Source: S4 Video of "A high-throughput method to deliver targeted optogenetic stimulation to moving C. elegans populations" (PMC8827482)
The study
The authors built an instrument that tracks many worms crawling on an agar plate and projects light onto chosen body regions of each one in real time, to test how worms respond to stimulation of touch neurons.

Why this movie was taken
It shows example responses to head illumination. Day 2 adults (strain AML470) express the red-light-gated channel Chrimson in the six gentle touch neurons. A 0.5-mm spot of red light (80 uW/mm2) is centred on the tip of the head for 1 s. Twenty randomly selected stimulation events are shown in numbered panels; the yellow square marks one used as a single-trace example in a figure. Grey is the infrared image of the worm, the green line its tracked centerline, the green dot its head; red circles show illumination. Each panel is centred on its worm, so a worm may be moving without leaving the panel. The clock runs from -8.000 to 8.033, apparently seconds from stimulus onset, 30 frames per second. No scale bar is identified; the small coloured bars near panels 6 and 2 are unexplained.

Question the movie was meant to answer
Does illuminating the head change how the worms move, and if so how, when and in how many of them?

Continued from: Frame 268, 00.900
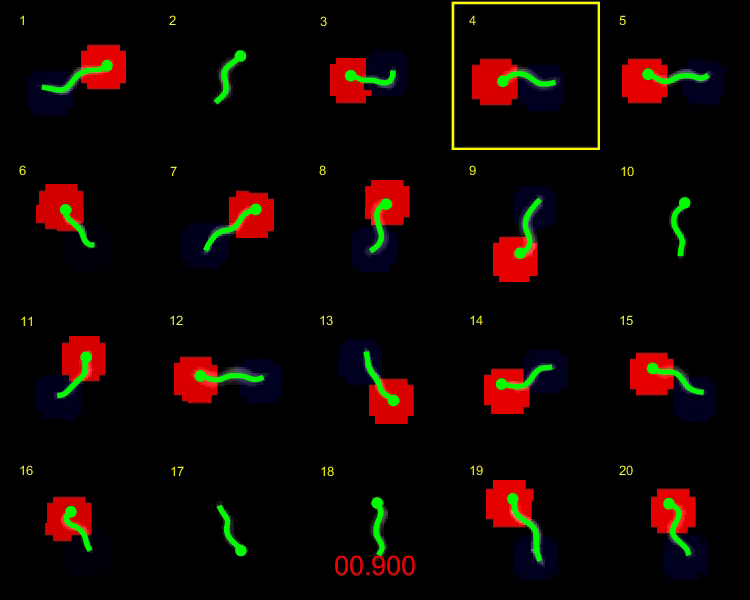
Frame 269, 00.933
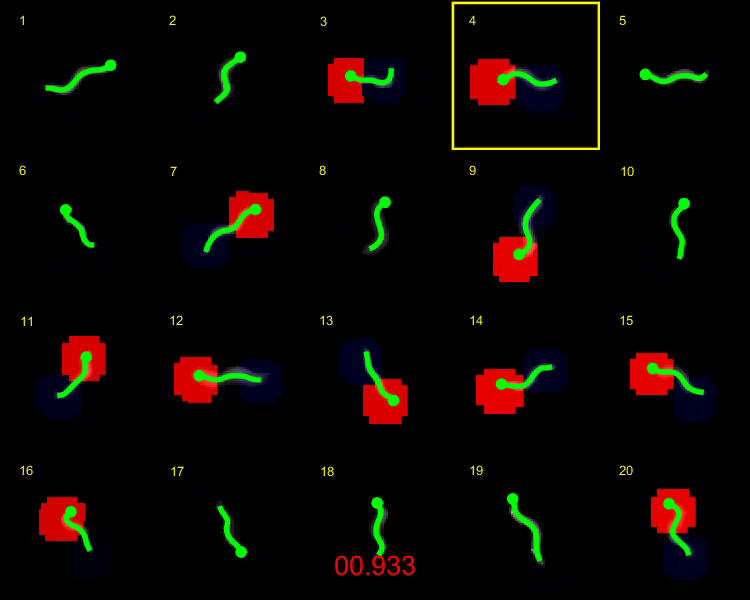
Worms already reversing continue to do so, but this 33 ms step is too brief to add a convincing new responder. In worm 3 the tail curl tightens very slightly, and in worm 4 the anterior arch lies marginally closer to the head; both fit ongoing tail-to-head waves, though neither change would be convincing alone. Worm 4's head now sits about halfway from the centre of its spot to the rear edge, and only about the front quarter of its body is lit, down from 40%. It is probably backing away faster than the projected light follows, so less of its ALM process is exposed.

Light has also ended for worms 1, 5, 6, 8 and 19, leaving 11 lit. The staggered ending probably reflects stimulus timing, not biology. Worm 8, already reversing, keeps its opposed neck and tail bends and does not immediately resume forward waves. Chrimson closure and muscle relaxation both take time, so this cannot yet show that AVA activity outlasts ALM and AVM input.

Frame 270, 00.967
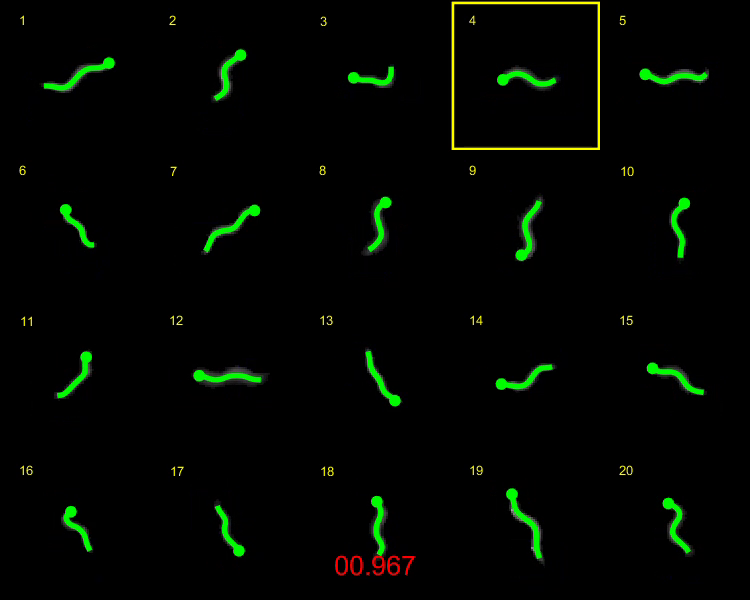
Every worm is now in the dark, so their anterior touch neurons have lost the Chrimson drive. The last 11 spots, on worms 3, 4, 7, 9, 11-16 and 20, disappear together. The faint tail patches vanish with them, as expected if they mark a tail target that received no light. Chrimson should close over tens of milliseconds, letting ALM and AVM repolarize.

No worm visibly changes its motor state in this 33 ms. Worm 3 keeps its tail curled, worms 4 and 8 keep their opposed bends, and worm 16's neck stays hooked. That is expected even if drive is already falling, because muscle cannot reshape a bend this quickly.

Ten worms, 1-10, enter the dark with bends travelling headward. From here, any continued headward wave in them must be sustained downstream. In other work, AVA activity can outlast a brief touch, and reversals commonly run for seconds. Worms 13, 14, 17, 18 and 19 enter it paused or nearly so, and should resume forward crawling if only the touch input was holding them. Worm 20 alone is still crawling briskly forward.

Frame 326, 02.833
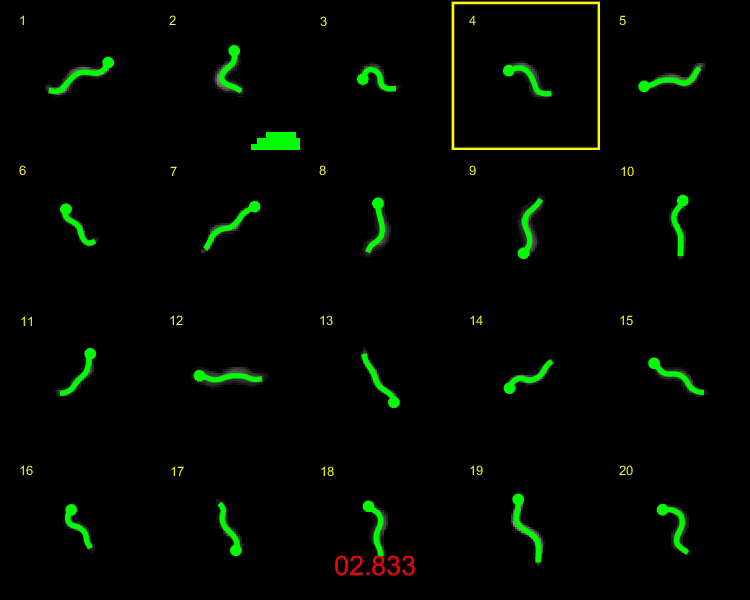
Reversal now outlasts touch-neuron drive in five worms, while in five others it ended soon after the light. Worm 4 completes about one backward cycle, each bend moving up to its neck as another forms at its tail, roughly matching its forward pace. Worm 3's curled tail was indeed a launched bend; it travels to the head, followed by an opposite bend. Worms 1 and 2 also keep reversing, and worm 5, which began under the light, continues more slowly. Chrimson should have closed long ago, so AVA and its partners probably sustain this activity.

Worms 7, 9 and 10 stop moving headward by about 1.1-1.2 s, worm 8 by 1.3 s and worm 6 by about 1.4 s; all then pause, so their backward drive seems to follow the input closely without forward drive returning at once.

Worms 13, 14 and 17, which halted without reversing, stay nearly still until about 2 s and then pass bends tailward again. Worm 19 pauses and resumes sooner. Worm 20, which crawled through the light, slows almost to a halt after 1.2 s, a late pause, and worm 18 slows similarly. Worms 11, 12 and 16 change little.

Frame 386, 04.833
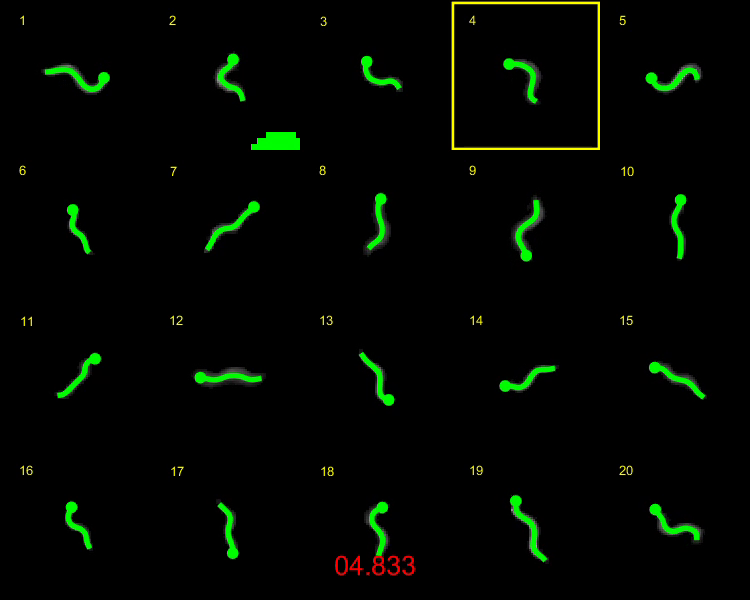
The population has split further: in worms 1 and 4 the backward circuit still runs almost 4 s after the light ended, while others are back in forward crawling. Worm 4 sends nearly another full cycle headward in 2 s, as fast as before. Worm 1 carries a bend from its tail to just behind its head. The other long reversals run down one by one: worm 2 slows after about 3.4 s and then holds its deep bend, while worms 3 and 5 stop moving headward at about 4.4 s. Long-closed Chrimson cannot sustain the remaining reversals; persistent AVA activity with suppressed AVB probably does.

Worm 9, whose reversal was brief, swings its head and passes bends tailward, so AVB and B-type drive has probably recovered. Worm 6 resumes likewise; worm 8 advances only slightly. Worms 13, 14, 17, 18, 19 and 20 crawl forward at about their former pace, so their pause was temporary. Worms 7, 10, 12 and 16 barely move. In other work, longer touch-evoked reversals are more likely to end in an omega turn (PMC7373423); none appears yet.

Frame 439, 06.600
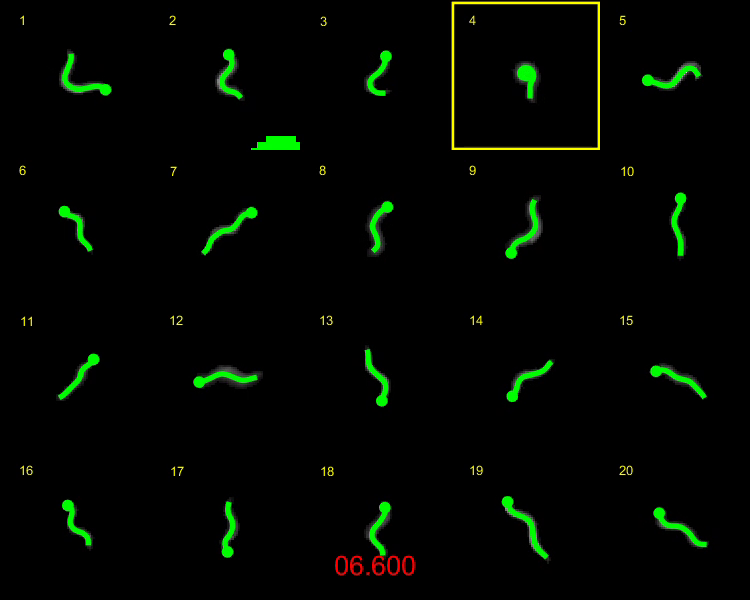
The long touch-evoked reversal in worm 4 now ends in an omega turn. Its headward waves die out by about 5.3 s; from about 5.7 s its head curls back steeply, meets its own body by 6.3 s and coils by 6.6 s, when the collapsed centerline hides the head. In other work, RIV and SMD head motor neurons start the steep ventral bend, while tyramine acting on SER-2 reduces GABA release onto ventral muscle and so deepens the ventral contraction (PMC3614513); this reorients an escaping worm, though ventral cannot be identified here. Worm 3 makes a milder version: its head closes into a C, which travels tailward as the head extends in a new direction, so forward drive has returned.

Worm 2 also resumes slow tailward waves, whereas worm 5 stays stalled. Worm 1 still reverses, as its deep tail bend moves headward 5.6 s after the light. From about 5.2 s worm 8 passes its mid-body arch up to the head and follows it with an opposite bend, a second reversal that is probably spontaneous; long-static worm 12 also slips slightly headward. Worms 6, 9, 13, 14 and 17-20 continue forward; 7, 10, 11 and 15 barely move.

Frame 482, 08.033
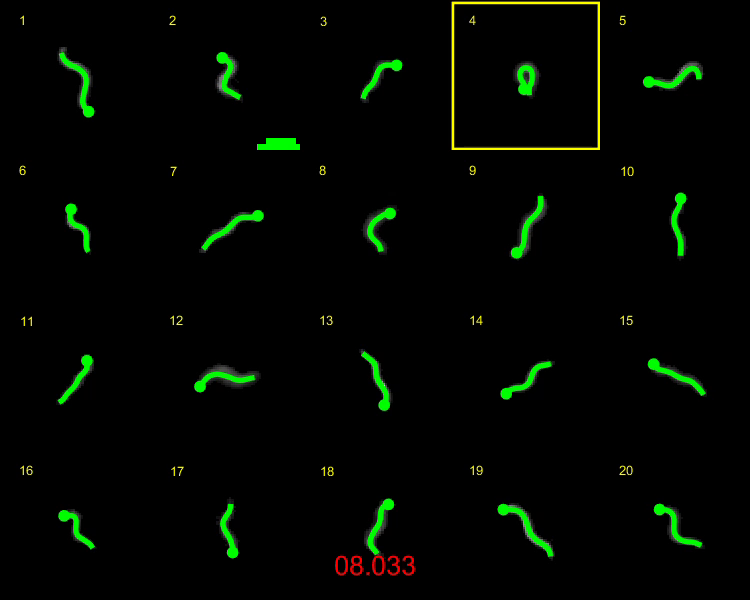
The backward circuit still controls worms 1 and 8, while worm 4's escape turn shows forward drive returning. Worm 4's loop begins in its anterior with the tail projecting, then shifts back until head and tail meet around a mid-body arch. The omega bend is thus travelling tailward, probably under B-type motor neurons, but the animal has not yet uncoiled. Worm 8 sends nearly a full cycle headward in 1.4 s, and worm 1 still reverses 7 s after the light, so AVA probably remains active. Worms 2 and 5 have essentially stopped; worm 3 crawls forward, like 6, 9, 13, 14, 17, 18, 19 and 20, and worm 7 starts a new head bend. Worms 10 and 15 barely move.

Across the movie, anterior light was followed by headward waves in ten of 20 worms (1-10), beginning between about 0.2 and 0.7 s, long-lasting in worms 1-5 and brief in 6-10. Most of the others that had been crawling forward halted for a second or so, then recovered. Only worm 7's brief twitch preceded the light, which supports evoked braking and reversal; which of the two a worm showed probably reflects Chrimson level or downstream state.

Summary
Crawling *C. elegans* switch between a forward circuit (AVB, B-type motor neurons), which passes bends tailward, and a backward circuit (AVA, A-type motor neurons), which passes them headward. In other work, ALM and AVM excite the backward circuit and inhibit the forward one (PMC3614513).

From -8 s to onset, most worms crawled forward at varying paces and a few barely moved; the only headward shift was a brief twitch in worm 7 at about -0.5 s. At 0 s, red light covered every head, presumably depolarizing anterior touch neurons through Chrimson. Headward bends began at about 0.2 s in worms 1, 2 and 6, at 0.3-0.45 s in 3, 4, 5, 7 and 8, and at 0.6-0.7 s in 9 and 10. Worms 13, 14, 17, 18 and 19 halted or nearly halted without reversing; worm 20 crawled through the light and slowed after 1.2 s.

All light had ended by 0.967 s. Worms 6-10 stopped reversing by about 1.1-1.4 s, worms 2, 3 and 5 at about 3.4-4.4 s, and worm 4 at about 5.3 s, followed by an omega turn; worm 1 still reversed at 8.033 s. The halted worms were mostly crawling forward again by about 2-3 s.

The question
Yes: head illumination was followed by reversal in ten of 20 worms (1-10), starting about 0.2-0.7 s after onset, and by a temporary halt in most others. Of 14 worms advancing at more than 0.1 body length per second before the light, 13 were below a third of that rate, or going backward, at 1-2 s. Worm 4 shows it best: a tailward-moving arch before light (-0.033 s), braking (0.400 s), then headward bends (0.633-0.933 s) and a final omega turn (6.600-8.033 s).

The study's no-light movie supports an evoked response: there only one of 20 worms slipped briefly headward around sham onset, and none of 14 comparable forward crawlers slowed this much. In its tail-illumination movie none of 20 began a headward shift of this size in the same window. Limits remain: panel centring removes displacement, timing is good only to about 0.1 s, worms 11, 12, 15 and 16 were too slow to judge, worm 8's second reversal at about 5.2 s is probably spontaneous, and no Chrimson-inactive control appears.

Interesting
1. Reversals fall into two groups: worms 6-10 stop within about half a second of light-off, whereas worms 1-5 continue for seconds. Brief drive might fail to ignite self-sustaining AVA activity. I am confident of the durations, not the mechanism. Test: image AVA calcium during stimulation, or silence AVA just after light-off.

2. The same light made some worms reverse and others only halt. Halting could mean that AVB is inhibited while AVA stays below threshold. Prior activity does not decide it: slow worms 1, 3 and 5 reversed, whereas fast worm 19 only halted. Worm 20, whose head was sharply hooked at onset, neither halted under the light nor reversed; in other work, turning suppresses touch-evoked reversal upstream of AVA (PMC10617738), though that it was truly turning is my guess. Test: stimulate the same worms repeatedly at defined phases, measuring Chrimson level and AVA/AVB activity.

3. Worm 4's reversal ended in an omega turn, while worm 3 made only a milder C-shaped turn after a somewhat shorter one. In other work, longer touch-evoked reversals more often end in omega turns (PMC3614513, PMC7373423). Here this rests on two animals. Test: relate reversal length to turn angle across many events, then silence RIV or SMDV, or remove tyramine.

